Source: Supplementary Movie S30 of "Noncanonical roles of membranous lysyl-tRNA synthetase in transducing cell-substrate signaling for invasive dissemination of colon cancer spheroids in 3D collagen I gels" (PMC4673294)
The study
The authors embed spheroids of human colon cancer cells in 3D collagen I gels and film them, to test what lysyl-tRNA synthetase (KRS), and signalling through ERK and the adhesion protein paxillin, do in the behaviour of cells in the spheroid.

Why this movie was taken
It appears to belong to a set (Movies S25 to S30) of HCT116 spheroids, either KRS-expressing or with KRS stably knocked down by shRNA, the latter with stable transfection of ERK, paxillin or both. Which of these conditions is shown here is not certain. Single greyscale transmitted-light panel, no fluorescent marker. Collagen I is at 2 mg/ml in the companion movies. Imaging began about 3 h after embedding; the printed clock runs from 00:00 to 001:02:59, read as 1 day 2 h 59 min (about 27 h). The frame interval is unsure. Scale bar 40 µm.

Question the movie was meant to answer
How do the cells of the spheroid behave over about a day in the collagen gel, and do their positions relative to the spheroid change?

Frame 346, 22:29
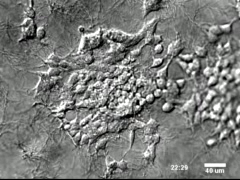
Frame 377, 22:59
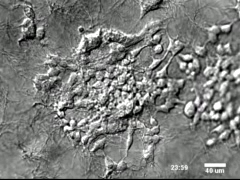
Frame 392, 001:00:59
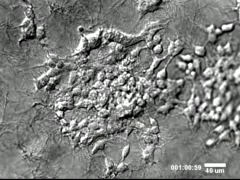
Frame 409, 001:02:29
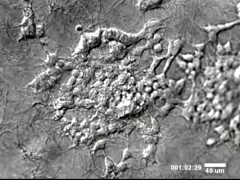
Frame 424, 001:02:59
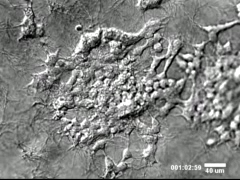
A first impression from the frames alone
A later cell follows an earlier escape route after the visible tie was lost. Seen: a cell appears at the margin above the faded tie, becomes spindle-shaped on it, stretches outward and ends as a compact cell joined to the leaders. Inference: the route may be stored as aligned collagen, a retraction fibre or deposited adhesive membrane. Alternatively a thin cell process was present all along but out of focus.

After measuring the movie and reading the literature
Later cell moves out along a surviving strand
Roughly 7-9 hours after two colon cancer cells crawled out of a cell ball on a thin strand, one other cell moved out along that strand's line and reached them; the strand had dimmed but most of it was still there, so no stored route is needed, and one event cannot show that the strand guided it.

What is untested comes first. Whether the strand guided the later cell, and what the strand is made of, cannot be settled here: the movie has no membrane or collagen label, nothing was cut, and there is one event.

What is seen: two cells leave the lower margin of the spheroid, and the right-hand one draws out a trailing arm that thins into a strand joined to the margin. Some 7-9 hours later a round cell sits on the margin above it (frames 329-337), becomes a spindle lying on it (345-377), and ends as a compact body further out, touching the leaders. With 54 distinct images 30 minutes apart, this rests on about a dozen time points. That half of the first reader's observation stands, for 1 of 1 followers on this strand. The leader pair's other tie was not used, and at least two cells left nearby off the strand.

The other half, that the tie had been lost, does not stand. Contrast along the whole path exceeded five parallel lanes from frame 243 to 345, though one fibre-rich lane came close (30 against 26 at frame 329). The middle never faded (62 against 17 at frame 337). The top did reach background, and at several times fell below the left-hand lane (31 against 45 at frame 329). A short break there is possible, but a memory of a vanished route is not needed. A mostly surviving link is simpler, and was the first reader's own alternative.

The strand's origin is less clear than its survival. It emerges with the leader's arm, and the middle of the lane is nearly blank just before. But older fibres lie near the upper path and just left of the lower path from the first images, so collagen gathered by the leader is a serious rival. Crawling and towing cannot be separated.

No opened movie gives a clear repeat. One untreated movie, other12, shows a second cell leaving beside a tethered escapee and joining it. In other29 a tie vanished for about 2.5 hours and was re-made, apparently by the outer cell, with no follower. The mock knockdown movie has no escapes and cannot test the point.

Fig. 5E and the caption indicate paxillin-rescued shKRS2-3 cells. The paper scores dissemination and mentions no followers or strands. Follower cells using leader-made trails are already published, with labels and tests, as is streaming on fibres. What is left is one unlabelled example in HCT116, of modest interest.

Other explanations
1. Collagen fibre guidance, with or without a cell process along it: about 30%. For: older fibres near both the upper and lower path from frame 7; contact guidance is established knowledge. Against: middle of the lane is near background before the leaders pass; the lower fibre is about 5 px to the left.

2. Stored route used after real tie loss (remnant fibre or deposited trail): about 7%. For: upper band at background at 329-337. Against: middle never lost; a short fade is ordinary in low-resolution DIC.

3. Chance exit at a busy margin: about 8%. For: one event, and nearby exits off the strand. Against: the body stays on the line for seven samples.

4. Towing by attached leaders instead of crawling: not separable from the main reading. The paper reports E-cadherin kept at disseminating cells.

5. Division of the round cell at 329-337, one daughter remaining as the wedge: unresolved; it changes who the follower is, not its path.

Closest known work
Nearest: PMC9091308 (opened at matched passages). MCF10CA breast cancer cells leave hyaluronan- and vesicle-rich trails and followers use them, less so without pericellular hyaluronan. Same: a follower on a leader's path. Differs: labelled, tested and tracked there; here one unlabelled colon cancer cell and a strand that persists.

PMC8234170 (opened at matched passages): tumour cells stream as elongated cells on thin fibres. Same: spindle motion on a thin line. Differs: known fibre substrates.

Abstract only, not opened: PMC10760762 (leader cells and aligned collagen), PMC9030013 (tunnelling nanotubes between cells on fibres), PMC9110550 (invasion through collagen channels).

Left as new: one HCT116 example of a cell leaving a spheroid along a strand trailing from earlier escapees.

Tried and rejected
- Tie fully lost: rejected for the middle; open for the top at 329-337.
- Drift or focus jump: small drift only, and the strand lasts many samples.
- Repeated frames: real, 8 copies per image; distinct images used.
- Strand purely a pre-existing collagen fibre: not excluded. Older fibres lie near the upper and lower path; only the middle lane was near background beforehand.
- Weighted body tracking: margin-biased, not relied on.
- other29 as a repeat: rejected. Tie absent at 265-303, re-made from the outer cell's inward spike at 311-319, body later at the margin.
- First draft said the strand formed about six hours earlier and that the older fibre was clear of the upper path: both corrected here.

